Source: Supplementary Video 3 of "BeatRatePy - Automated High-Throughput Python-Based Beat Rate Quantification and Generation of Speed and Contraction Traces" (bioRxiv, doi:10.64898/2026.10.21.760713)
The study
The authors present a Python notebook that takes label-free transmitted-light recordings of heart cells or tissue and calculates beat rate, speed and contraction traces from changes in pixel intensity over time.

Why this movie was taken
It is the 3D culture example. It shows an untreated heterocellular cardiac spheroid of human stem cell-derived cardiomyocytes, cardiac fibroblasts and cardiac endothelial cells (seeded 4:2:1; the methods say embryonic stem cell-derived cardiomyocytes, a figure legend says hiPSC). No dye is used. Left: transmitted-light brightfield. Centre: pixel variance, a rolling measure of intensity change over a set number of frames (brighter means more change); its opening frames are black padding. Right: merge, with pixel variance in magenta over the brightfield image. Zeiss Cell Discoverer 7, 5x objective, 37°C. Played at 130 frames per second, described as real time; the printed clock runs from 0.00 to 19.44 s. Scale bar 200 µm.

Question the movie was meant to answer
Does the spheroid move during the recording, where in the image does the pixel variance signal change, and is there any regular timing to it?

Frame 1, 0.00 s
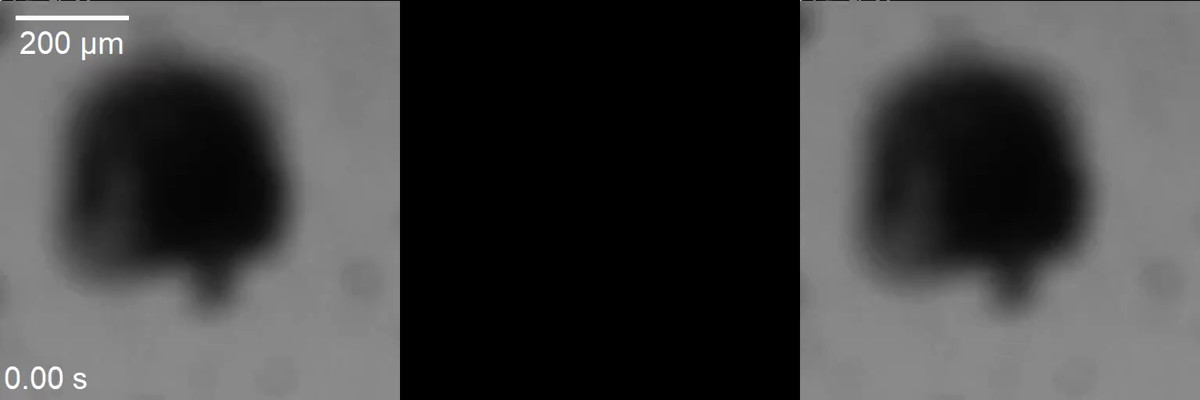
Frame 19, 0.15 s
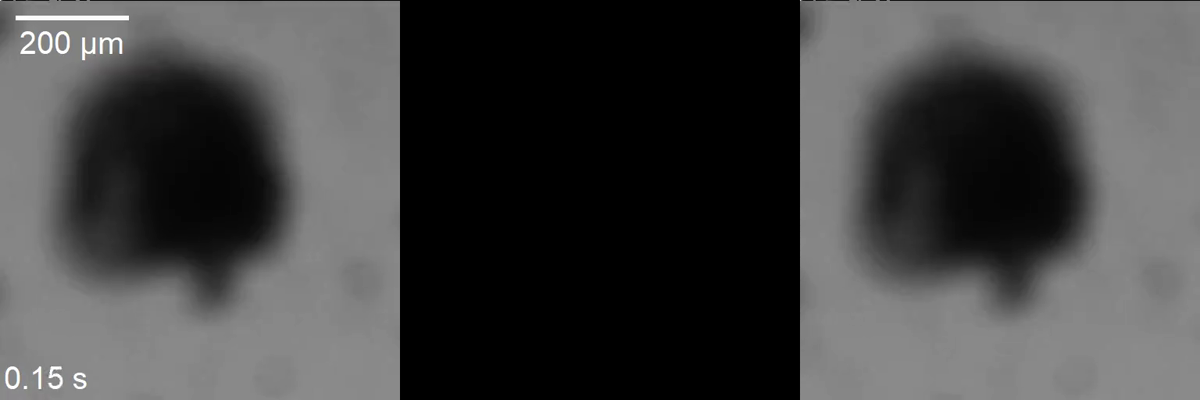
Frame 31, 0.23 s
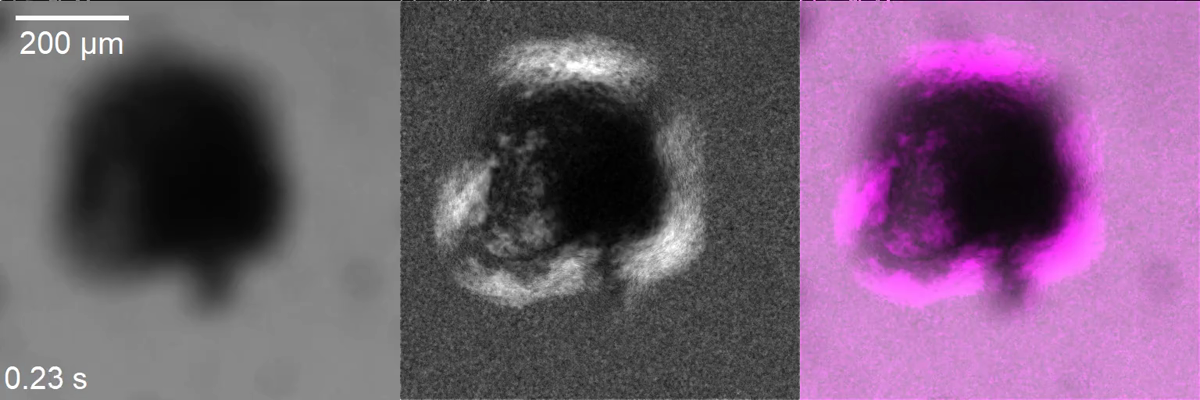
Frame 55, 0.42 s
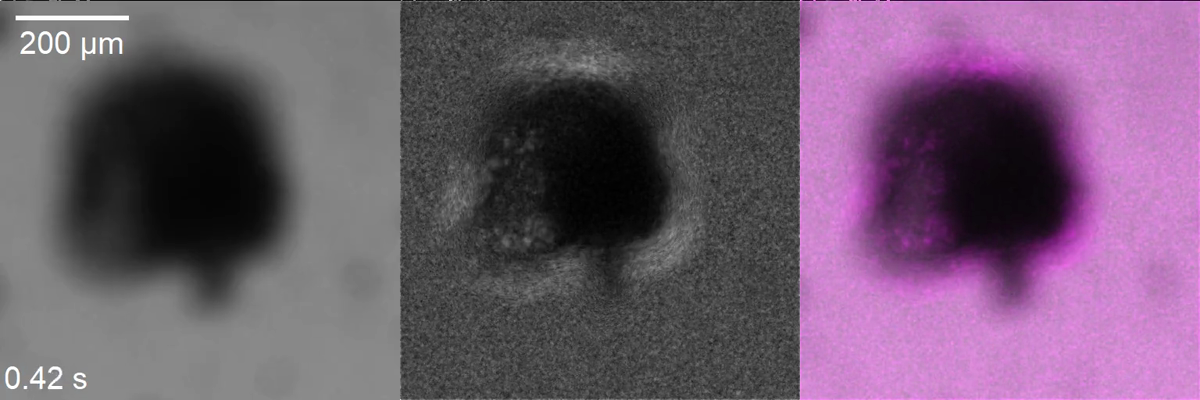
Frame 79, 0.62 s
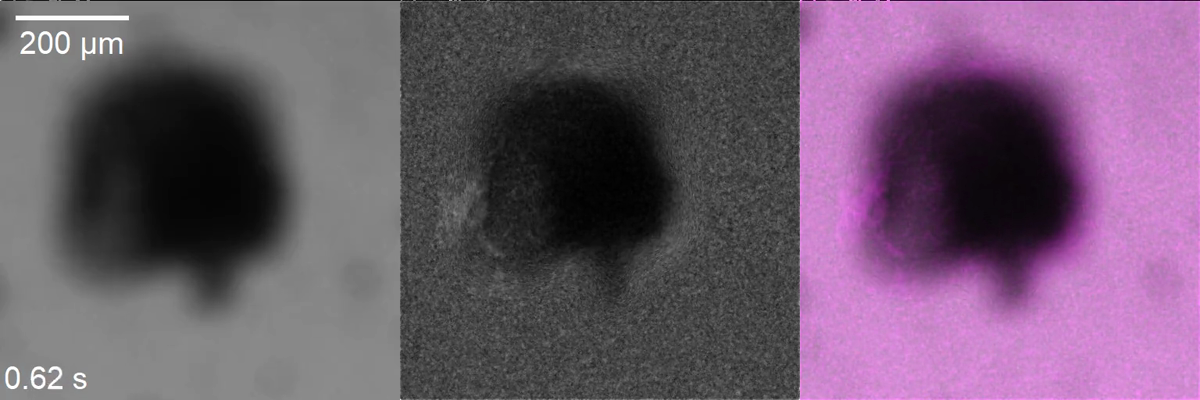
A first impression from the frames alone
The printed clock advances in steps of about 38.5 ms, so the movie may hold only about 506 distinct time points (about 26 per second), not 2530. The readable clock values (0.15, 0.23, 0.42, 0.54, 0.62, 0.85, 1.08, 3.97, 7.12, 10.63, 13.78, 17.48, 19.44 s) all fit whole multiples of about 0.0385 s. They match one step per five file frames: 2530/5 = 506, and 505 steps end at 19.44 s. The likely reading is that each recorded image is repeated to fill a 130 frame/s file. If so, a stroke of about 0.1 s is sampled only two or three times. The 20-30 ms regional lags are then sub-sample interpolations, and the quoted 0.02 s interval spread is about half a sampling step, so it sets only an upper limit on true beat-to-beat variability. The mean period is about 22 samples and is much better supported. The sheets cannot show whether neighbouring frames are actually identical.

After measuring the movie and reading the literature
Coarse clock steps come from skipped movie frames
The clock only seems to jump in 38.5-millisecond steps because our decoder kept every fifth frame of the file; the paper's frame count, duration and figure time labels say the heart spheroid was recorded at about 128 images per second.

A beating spheroid shortens within a fraction of a second, so filming at 26 or 130 images per second matters for claims about contraction speed, regional delay or steadiness. The first reader noticed that readable clock values were multiples of about 38.5 ms and suspected that each image was repeated five times.

First, what could not be done. The direct test compares five consecutive file frames, and our copy holds only one frame in five, 506 of 2530. None of the runs could be inspected. That neighbouring frames are distinct is therefore inferred.

The clock values are real, but the step has a plain cause. Requests for frames 2 to 8 return only frame 1 or frame 6. Sixteen of 16 clock readings fit 0.0077 s per file frame, and five of those make 38.5 ms. Both other movies, decoded one frame in two, show steps of two frame intervals. The step follows our sampling.

Because a held clock would look the same on kept frames, independent timing is needed. The Methods give 2530 spheroid frames in 19.69 s, about 128.5 per second. Figure 2 carries time labels on a different scale from the movie clock. Five of five sit on whole frames of a 7.786 ms interval, error 0.24 ms, about one in 100,000 by chance, and they fit no five-frame grid. The same test gives whole frames for five of five labels in Figure 1.

Pixel evidence is weaker and mixed. Skew of the background grain in the centre panel favours distinct frames if that panel is a variance, as the paper says and as its relation to brightfield change suggests (correlation 0.886 against 0.821 for standard deviation). If it were a standard deviation, held frames would fit better. The grain's relative spread lies between the two models, and its autocorrelation fits held frames marginally better, 0.020 against 0.022. These do not decide the matter; the acquisition record and figure labels do.

One caution survives. Any delay of 20-30 ms measured on our decoded copy is below its 38.5 ms spacing. That limits our copy, not the authors' data, whose stated rate exceeds the 70 frames per second recommended by MUSCLEMOTION.

Side notes. The movie clock ends 1.1% short of the stated duration. Table 1 appears to exchange the monolayer and spheroid beat rates: the movies give 0.39 and 1.17 Hz respectively, the table the reverse.

Verdict: a decoding artefact, already answered by the paper's acquisition details. Nothing is left as new.

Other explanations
1. Each acquired image repeated five times (the first reader). For: a held clock gives the same values on kept frames; some grain measures fit it as well or slightly better. Against: 2530 acquired frames in the Methods; 5 of 5 Fig. 2 labels reject any five-frame grid with four different remainders modulo five; grain skew if the panel is variance. About 1%.
2. Acquired at about 128 frames/s, but the MP4 encoder held frames. For: in-between frames unseen. Against: nothing measured requires it; the file has the same 2530 frames as the Methods give. About 2%.
3. Codec smoothing makes neighbouring frames nearly alike. Untested; would not produce the clock step.

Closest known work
Nearest paper opened: PMC5805275 (MUSCLEMOTION, frame-rate passage), which recommends more than 70 frames/s to sample the fast upstroke. Same: the concern that about 26 frames/s would undersample a contraction. Differs: this recording is stated at about 128 frames/s, so the concern does not apply. PMC10799933 (software comparison on cardioids) was not opened and is only a lead. Searches gave nothing closer. Nothing is left as new.

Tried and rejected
(1) Identity of consecutive frames: impossible; no MP4 of the movie in the sandbox, guessed further file not listed.
(2) Grain autocorrelation: a window of about 28-29 frames fits both models, distinct rms 0.022, held 0.020. Not discriminating.
(3) Grain relative spread: 0.14 as displayed; undoing the spatial blur gives about 0.37 per rendered pixel. Blur-matched simulations give 0.07-0.09 distinct and 0.17-0.21 held for variance. In between, and display offset unknown: inconclusive.
(4) Grain skew, not affected by display offset: favours distinct frames only if the panel is variance. Compression may also alter it, and no independent calibration of it was made.
(5) Window of 26-30 black frames exceeds the 22 expected for offset fraction 0.2 at 1.17 Hz; unexplained, not pursued.

